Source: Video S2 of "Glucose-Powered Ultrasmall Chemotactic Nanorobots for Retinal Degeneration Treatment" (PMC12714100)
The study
The authors make cerium oxide nanoparticles under 10 nm, coated with poly(acrylic acid), plain or carrying single gold atoms (Au1-CeNPs) or gold clusters. They study them in solution, in cultured cells and in eyes.

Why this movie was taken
It is one of three matching movies, one per particle type; the printed label says Au1-CeNPs. HT1080 human fibrosarcoma cells were incubated for 30 min with DiI-tagged particles (20 µg/mL in the uptake protocol), washed, stained for 20 min and imaged live by confocal microscopy. Green: mitochondria (MitoTracker Green FM). Red: lysosomes (LysoTracker Deep Red). Yellow: nanoparticles (DiI); overlapping colours may mix. The paper's confocal images were deconvolved in ImageJ; this is not stated specifically for the movie. Single panel, 12 frames. Printed clock 00:00 to 04:12 "min"; the text mentions observation over a few hours, so the clock unit is uncertain. Scale bar 10 µm.

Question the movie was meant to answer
Where is the nanoparticle signal relative to the cell, mitochondria and lysosomes, and does its position change over time?

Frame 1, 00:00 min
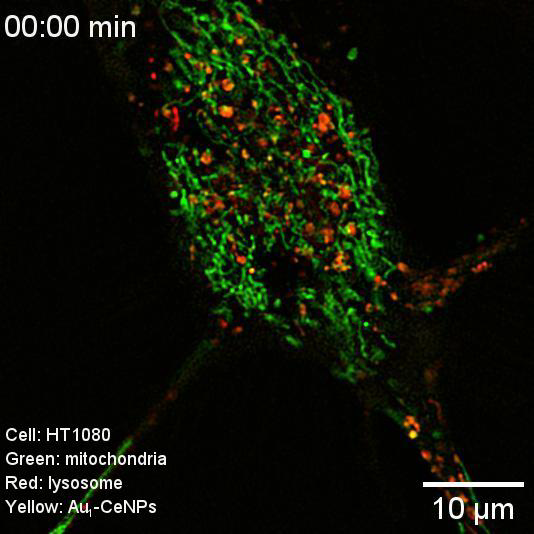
An HT1080 fibrosarcoma cell has already taken up Au1-CeNPs, and the movie asks where that cargo sits and whether it moves. Nanoparticles of this kind typically enter by endocytosis, then pass through endosomes that acidify and fuse with lysosomes, while motors carry these vesicles along microtubules. Because the cells were washed after a 30 min exposure, the movie mainly follows cargo already taken up or stuck to the surface. Single particles under 10 nm cannot be resolved, so each DiI spot is probably a vesicle holding many.

MitoTracker shows a largely filamentous mitochondrial network, with long parallel tubules along the cell's flank and shorter pieces centrally, giving no sign of wholesale fragmentation. Acidic vesicles, up to about 1.5 µm across, lie among the mitochondria and in files within the thin processes, consistent with microtubule transport. Most carry a mixed LysoTracker–DiI tint, suggesting that particles have reached late endosomes or lysosomes. A few, including a short tubule near the cell edge, look LysoTracker-dominated, while rare DiI-rich spots may be less acidic endosomes or heavily loaded vesicles.

The mitochondrial filaments show no obvious DiI. Still, MitoTracker overlapping LysoTracker could mimic the DiI tint, and DiI may leave its particle, so this merged view cannot settle colocalization.

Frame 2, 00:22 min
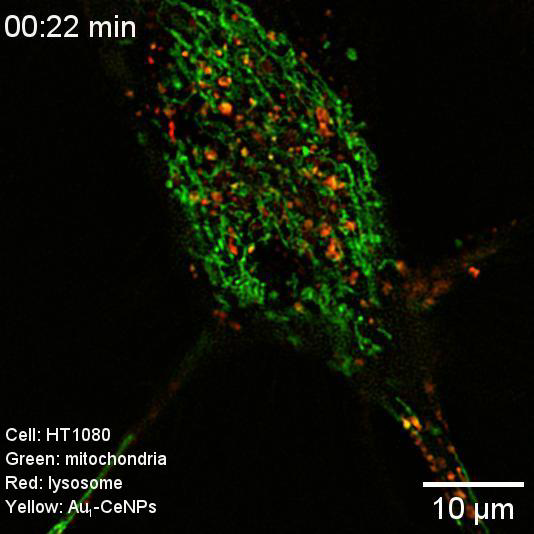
The cell begins to draw in the end that bears its lower processes while rearranging its loaded endo-lysosomes locally, with no sign that it is moving them to a new compartment. Near that end, a mitochondrial tubule and the loose vesicle cluster beside the organelle-poor zone shift about 0.8 and 1.3 µm toward the opposite end of the cell, whereas a large bright vesicle nearer that opposite end moves only about 0.4 µm. The unequal movement suggests local deformation rather than stage drift. The cluster also becomes more compact; vesicle contact or fusion could explain this, but so could a small focus change.

Many other large vesicles with the mixed LysoTracker–DiI tint stay recognizable within about 1–1.5 µm of their earlier positions, while smaller ones are harder to match. In the lower right process, the DiI-rich spot stays with its cluster but changes place within it. In the upper right process, a vesicle group moves about 0.9 µm along, closer to the body.

The LysoTracker-dominated tubule near the cell edge shifts about 1.2 µm the opposite way, toward the lower processes, and still shows little DiI, so not every acidic compartment appears equally loaded. Mitochondria bend but remain filamentous, with no clear DiI gain. That so many organelles remain traceable fits an interval of 22 seconds better than 22 minutes or longer, though it does not prove it.

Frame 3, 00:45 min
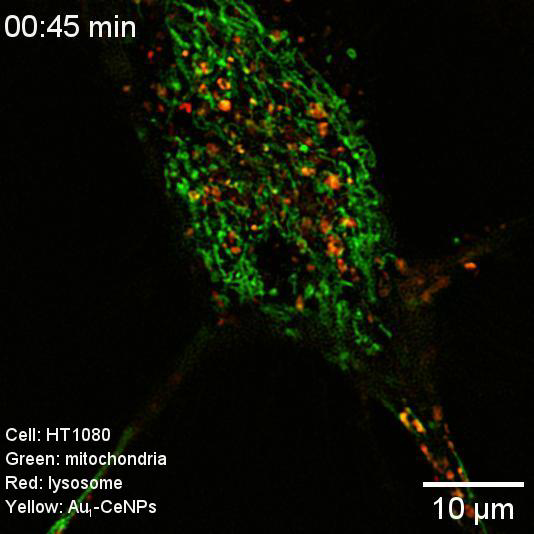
The cell keeps its loaded endo-lysosomes in place overall while reshaping individual compartments. The LysoTracker-dominated tubule near the cell edge, if it is the same one, moves about 2.5 µm inward and shortens into a bent form, farther than most large mixed-tint vesicles. That is compatible with a brief motor-driven run along a microtubule, and it still gains no obvious DiI.

Near the opposite flank, an elongated mixed-tint compartment now appears as two bodies. Touching vesicles may have separated or one compartment divided; a focal shift could also do this. The large vesicle with a dim centre persists, perhaps with cargo or dye near its membrane. In the upper right process, the vesicle moves about 0.7 µm closer to the cell body, and a fainter spot farther out moves about 1 µm the same way, so the process itself may be drawing in. Its tint leans a little more toward DiI, but so do vesicles across the cell, which points to fading LysoTracker rather than a local gain of DiI.

Mitochondria look rounder along the left flank but remain filamentous elsewhere, so this is probably local bending or refocusing rather than general fragmentation. They show no clear DiI gain.

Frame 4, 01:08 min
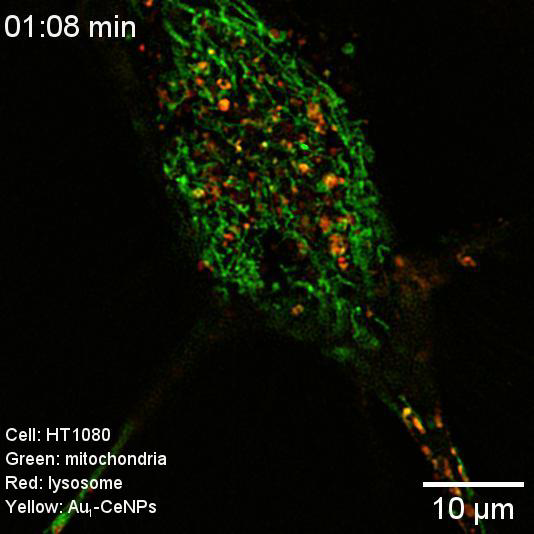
The cell still holds its larger loaded endo-lysosomes nearly in place away from its lower processes, while their smaller neighbours turn over around them and the process-bearing end draws in. The large vesicle with a dim centre and the bright one beside it move less than about 0.5 µm, so they are probably tethered or hemmed in by mitochondria and cytoskeleton. The mitochondrial tubule near the lower right process shifts about 0.6 µm. The LysoTracker-dominated tubule is no longer identifiable; it may have moved on, changed shape or left the focal plane, so its fate is unknown.

Near the opposite flank, the two mixed-tint bodies again lie in contact, which weakens the division reading and favours vesicles that touch and part. The cluster beside the organelle-poor zone now surrounds dim gaps, suggesting several apposed vesicles rather than one fused compartment. The vesicle-filled base of the upper right process shrinks, while its vesicle becomes curved, keeps its mixed tint and moves about 0.6 µm, mostly in step with a fainter spot farther out. Both observations suggest that the process is withdrawing.

Along the left flank, mitochondria look less rounded, supporting bending or refocusing over fragmentation. DiI remains mostly with acidic vesicles, with no clear transfer to mitochondria.

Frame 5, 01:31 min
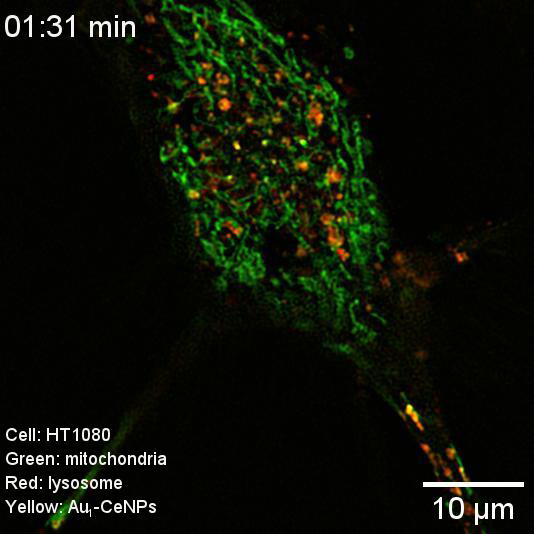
The cell keeps reshuffling its loaded endo-lysosomes while its process-bearing end goes on drawing in. The solid bright vesicle, far from that end, barely moves, whereas its dim-centred neighbour shifts about 0.5 µm and now looks lumpy, so it could be a ring of small apposed vesicles rather than one membrane-lined compartment, or simply cut at another depth. Near the lower right process, a mitochondrial tubule shifts about 0.6 µm toward the opposite end. The cluster beside the organelle-poor zone becomes narrower and its gaps fill, a reversal that fits shifting contacts or focus better than stable fusion.

Near the lower left flank, mixed-tint vesicles now form an arc bordered by a curved mitochondrion, a close arrangement that probably reflects crowding or contact. The lower left process fades and blurs, so it may be lifting out of focus. In the upper right process, the curved vesicle becomes more compact and shifts about 0.8 µm toward the cell body. A fainter spot farther out moves about 1.2 µm the same way and the base keeps shrinking, so withdrawal of the process explains the movement better than a motor-driven step of this vesicle alone.

A few compact central spots persist where DiI and MitoTracker may overlap, but vertical stacking could produce them. The long mitochondria along the right flank stay filamentous, without clear DiI gain.

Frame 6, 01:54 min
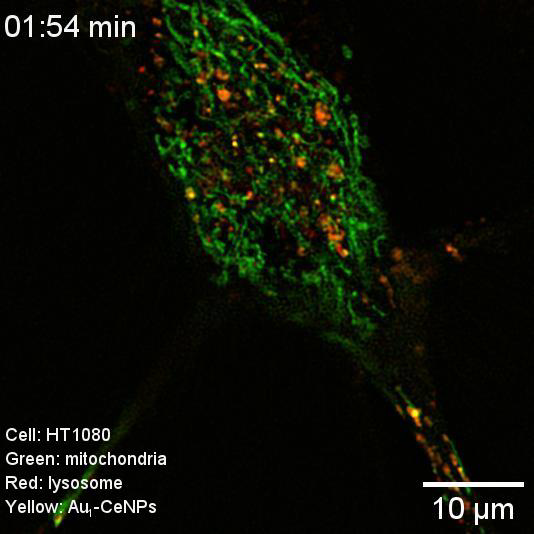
The cell is still sorting loaded endo-lysosomes locally, and even its steadiest vesicle now proves mobile as the inward movement reaches the middle of the cell. The solid bright vesicle shifts about 1 µm toward its dim-centred neighbour, which now looks crescent-shaped. Part of this displacement is shared by surrounding organelles, so only the remainder reflects the vesicle's own travel, and my earlier idea of firm tethering looks too strong.

The arc at the lower left flank no longer holds together, leaving scattered mixed-tint spots, as expected if separate vesicles were only transiently close. The cluster beside the organelle-poor zone regains lobes and gaps, again favouring apposed vesicles over fusion, although a focal shift could contribute. The organelle-poor zone itself becomes smaller.

In the upper right process, the vesicle elongates and moves about another 1.2 µm toward the cell body. A fainter spot farther out also moves inward and the vesicle-filled base shrinks again, so the withdrawing process probably carries them. In the lower right process, organelles move in opposite directions: the DiI-rich pair becomes one compact patch slightly farther from the body, while a vesicle in the file behind it and the ends of mitochondrial tubules move about 1 µm toward the body. This suggests transport or sliding within the process rather than drift of the process as a whole.

Mitochondria remain filamentous, with no clear DiI gain.

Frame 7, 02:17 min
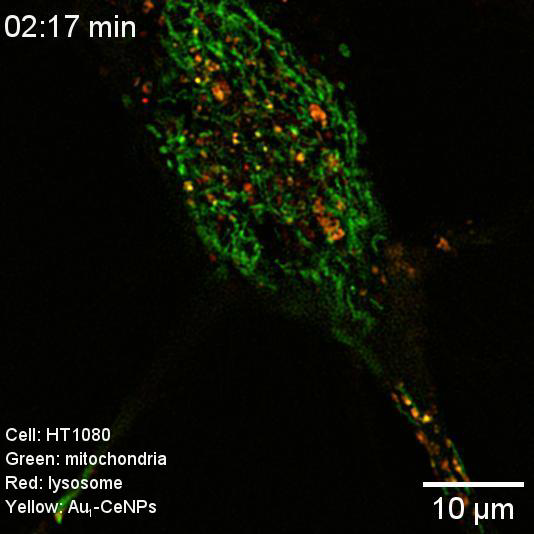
The cell body now shifts more broadly away from its lower processes while its loaded endo-lysosomes rearrange within it. Several traceable vesicles in the cell body move together by about 0.4–0.7 µm, whereas much of the file in the lower right process barely moves. Cell movement or deformation therefore explains this better than stage drift alone.

The previously solid vesicle becomes lumpy, with one brighter side, so it may be several apposed compartments, although a focal change could also expose its internal structure. Its crescent-shaped neighbour gives way to a small ring-like group, with no sign that the two merged. The cluster beside the organelle-poor zone draws in its tail by more than 1 µm, exceeding the shared shift, and keeps its internal gaps.

In the upper right process, the vesicle moves about another 1 µm toward the cell body, again together with a fainter spot farther out. That averages only about 0.04 µm/s, whereas moving dynein complexes in living human cells run at about 1.2 µm/s (PMC13016606), so slow withdrawal of the process is the simpler explanation, though brief runs with pauses cannot be excluded. The DiI-rich patch in the lower right process now resolves into a row of spots, the brightest about 1.3 µm farther from the body, suggesting separate vesicles spreading out.

Mitochondria along the left flank look shorter and rounder again, but elsewhere remain filamentous without clear DiI gain.

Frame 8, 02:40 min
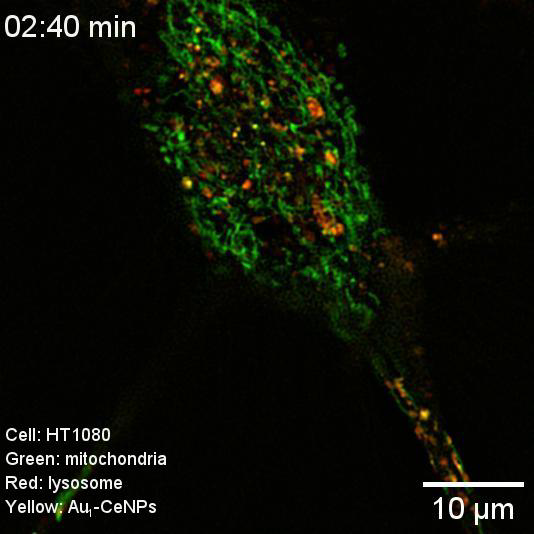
The cell body keeps shifting as a unit, carrying its loaded endo-lysosomes with it rather than sending them elsewhere. Organelles in the cell body move together by about 0.3–0.7 µm, much as before, whereas the far part of the lower right process barely moves, again suggesting cell deformation between attached ends.

The vesicle in the upper right process moves another 0.9 µm. The part of this that follows the shared shift is matched by nearby organelles, but the part directed along the process toward the body, about 0.65 µm, is much larger than theirs. A fainter spot farther out also moves inward and the process base shrinks further, so the process is still withdrawing with its cargo. The lumpy vesicle looks compact again, favouring shifting contacts or focus over lasting fusion or division.

A LysoTracker-dominated central vesicle brightens toward a mixed tint, while a diffuse patch by the right flank becomes a compact, DiI-rich spot. Cargo delivery is possible, but so is refocusing.

The small central spots where DiI and MitoTracker may overlap largely keep their spacing, which makes chance stacking less likely but does not show DiI inside mitochondria. The filaments show no clear DiI gain.

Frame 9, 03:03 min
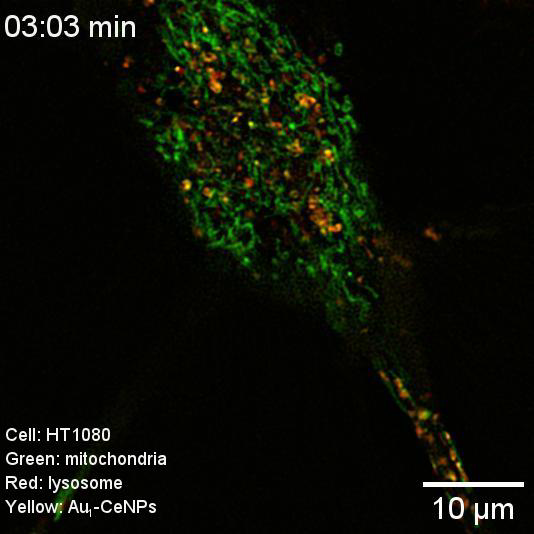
The cell body keeps shifting by about 0.2–0.6 µm, while the lower right process again barely moves. Within this drift, the cell rearranges its loaded endo-lysosomes locally. The large vesicle by the right flank breaks up into a lobed group about 1 µm away, with dimmer bodies beside it. It is therefore probably several apposed compartments, though refocusing could contribute. Its tint leans more toward DiI, which could mean a weaker LysoTracker signal rather than added cargo.

The pair of small central spots appears to move about 1.5 µm while its neighbour moves only about 0.5 µm. If I have matched them correctly, my note about their constant spacing no longer holds. Independent movement suits small vesicles better than particles fixed in the mitochondrial network.

The upper right vesicle moves about 0.6 µm, mostly along its process toward the body and farther in that direction than body organelles do, as expected if the shrinking process is still carrying it in. Mitochondria stay largely filamentous; a ring-shaped profile near the upper right flank may be a curled tubule. The filaments gain no clear DiI.

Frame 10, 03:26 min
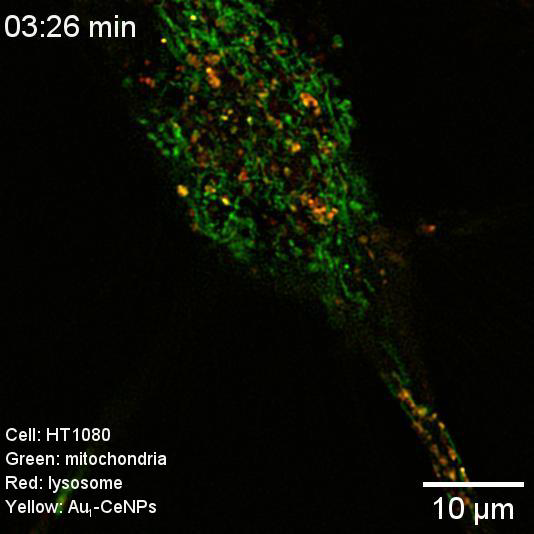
The cell body keeps shifting against its nearly stationary lower right process, carrying many organelles about 0.5–0.9 µm, but the cell's loaded endo-lysosomes do not all follow. A mixed-tint vesicle on the left flank moves about 0.6 µm the opposite way and loses its dim centre, while an inner neighbour stays almost in place and becomes brighter and more DiI-rich. These vesicles may be moving along tracks or following local deformation; refocusing could alter their appearance.

The DiI-rich spot by the right flank breaks into dimmer bodies, and the upper right vesicle, this time moving only with the shared shift, looks more LysoTracker-dominated. Such reversals weaken my suggestion that a tint change marked cargo delivery. The central pair moves another 1 µm or so, against about 0.5 µm for its neighbour, supporting independently mobile vesicles. Mitochondria remain largely filamentous, without clear DiI gain.

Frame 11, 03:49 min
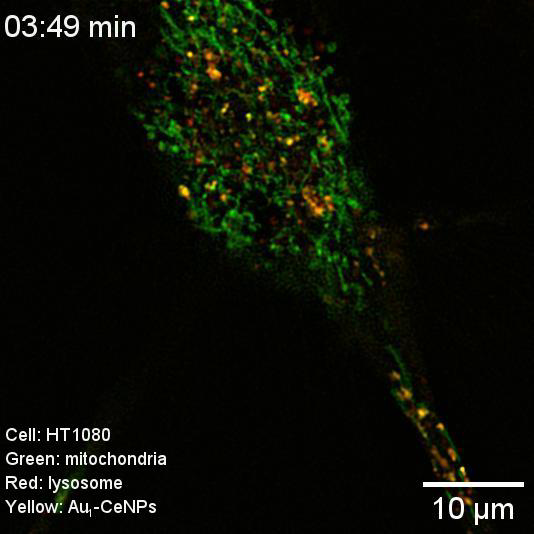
The cell body keeps shifting slightly against its lower right process, and its loaded endo-lysosomes trade neighbours without leaving for a new compartment. Most traceable vesicles in the body shift together by about 0.3–0.8 µm, but the one on the left flank barely moves, perhaps because it is held near the cell edge or follows local deformation.

The inner neighbour that had turned DiI-rich fades back to a mixed tint, so its earlier brightening should not be read as cargo gain. The upper right vesicle likewise regains a mixed tint as it moves about 0.7 µm along its process toward the body, a direction in which the body itself hardly moves, so the process resumes drawing in. The central pair draws together, from roughly 0.9 to 0.5 µm apart, and again outpaces its neighbour, fitting mobile vesicles coming into contact, not proven fusion.

A mixed-tint spot appears at the upper end of the otherwise steady lower right file, by arrival or refocusing. Mitochondria curl at the lower left but stay filamentous along the right flank, without clear DiI gain.

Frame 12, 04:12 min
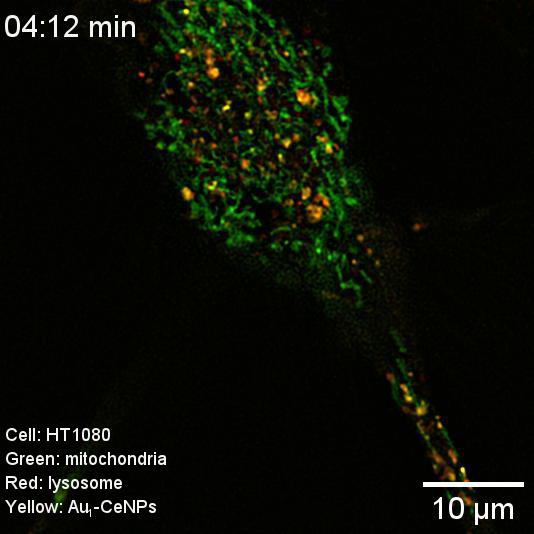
The cell body nearly stops drifting, exposing local movement of its loaded endo-lysosomes. Several traceable central vesicles shift by less than about 0.3 µm, yet the upper right vesicle still moves about 0.8 µm inward and dims. Because this step has nearly the same pace and direction as most earlier ones, continued withdrawal of the process is the likelier carrier; with no other spot left to follow there, dynein-driven transport cannot be excluded.

The cluster beside the organelle-poor zone separates into an upper vesicle and a rounder, lobed group, the clearest support yet for apposed compartments rather than one fused body. The central pair remains close together. In the lower right process, one mixed-tint patch resolves into two spots while the far end stays put.

Mitochondria bend along the right flank and uncurl at the lower left but remain filamentous. Across the movie, DiI stays mainly with LysoTracker-positive vesicles that move and change neighbours, with no clear passage into mitochondria. The compact spots where DiI and MitoTracker may overlap remain unresolved, and the merged signals cannot exclude a small transfer.

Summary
HT1080 cells typically take up nanoparticles by endocytosis and pass them to acidifying late endosomes and lysosomes, which motors carry along microtubules among the mitochondria. At 00:00 this cell already holds its cargo: most acidic vesicles combine LysoTracker and DiI. Throughout, vesicles jostle, touch and separate. From the first interval the process-bearing end draws in while the far part of the lower right process stays nearly fixed; from 01:54 the middle and upper body clearly follow. Tracked organelles end about 2–4 µm from their starts in the upper and middle body and about 6 µm near the lower right process, so the visible part of the cell shortens. This suggests retraction, perhaps of a migrating cell's rear. The upper right process withdraws too: its vesicle moves about 7.5 µm, mostly toward the body, in step with fainter spots farther out. Apparent fusion and division events mostly reverse, and the cluster beside the organelle-poor zone separates at 04:12, favouring transient contacts. Mitochondria bend and curl locally but stay largely filamentous. That so many organelles stay traceable supports reading the clock as minutes and seconds.

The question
The movie answers partly. Nanoparticle signal is inside the cell outline, mainly in LysoTracker-positive vesicles among mitochondria in the cell body (00:00, 01:08, 04:12) and along the lower right process (02:17, 03:03). Individual vesicles move and change neighbours, and the retracting body carries many with it, but the cell shows no clear transfer of DiI from lysosomes to mitochondria. Mitochondrial filaments gain no obvious DiI. Related DiI-loaded, poly(acrylic acid)-coated ceria in SAOS-2 cells also stayed apart from mitochondria at 4 h, but with serum it was not yet in lysosomes (PMC12908425), so lysosomal arrival here should not be taken for granted. Compact spots where DiI and MitoTracker may overlap (02:17, 04:12) remain unresolved. Merged signals, single focal planes and possible dye release prevent proof of colocalization or exclusion of small transfers. Entry itself preceded the movie.

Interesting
1. Vesicles lean steadily more toward DiI from the first interval to 03:49, and LysoTracker-dominated structures become rarer. The LysoTracker-dominated part of the signal falls by roughly 60% and MitoTracker-dominated signal by over 40%, so bleaching or dye loss, perhaps with a focus change, is likelier than cargo accumulation; falling acidity remains possible. I am confident of the shift, not its cause. Separate channels, ratiometric pH probes and particle-free controls would test this.

2. The process-bearing end moves farther than the upper body while the far lower right process stays put, the organelle-poor zone shrinks, and the upper right process loses its vesicle-filled base. The vesicle there averages about 0.03 µm/s, far below the roughly 0.6 µm/s of lysosomes on directed inward runs (PMC3908945), so the process probably carries it. The movement is fairly certain; myosin-driven contraction is a guess, and the lower left process fades as if leaving focus. Membrane labelling, z-stacks and myosin inhibition would test it.

3. Small DiI-rich spots, including the central pair (03:03–04:12), move among mitochondria and may overlap MitoTracker. They could be vesicles contacting mitochondria. I have low confidence in contact. Fast 3D super-resolution, single-dye controls and correlative electron microscopy would distinguish contact, entry and stacking.

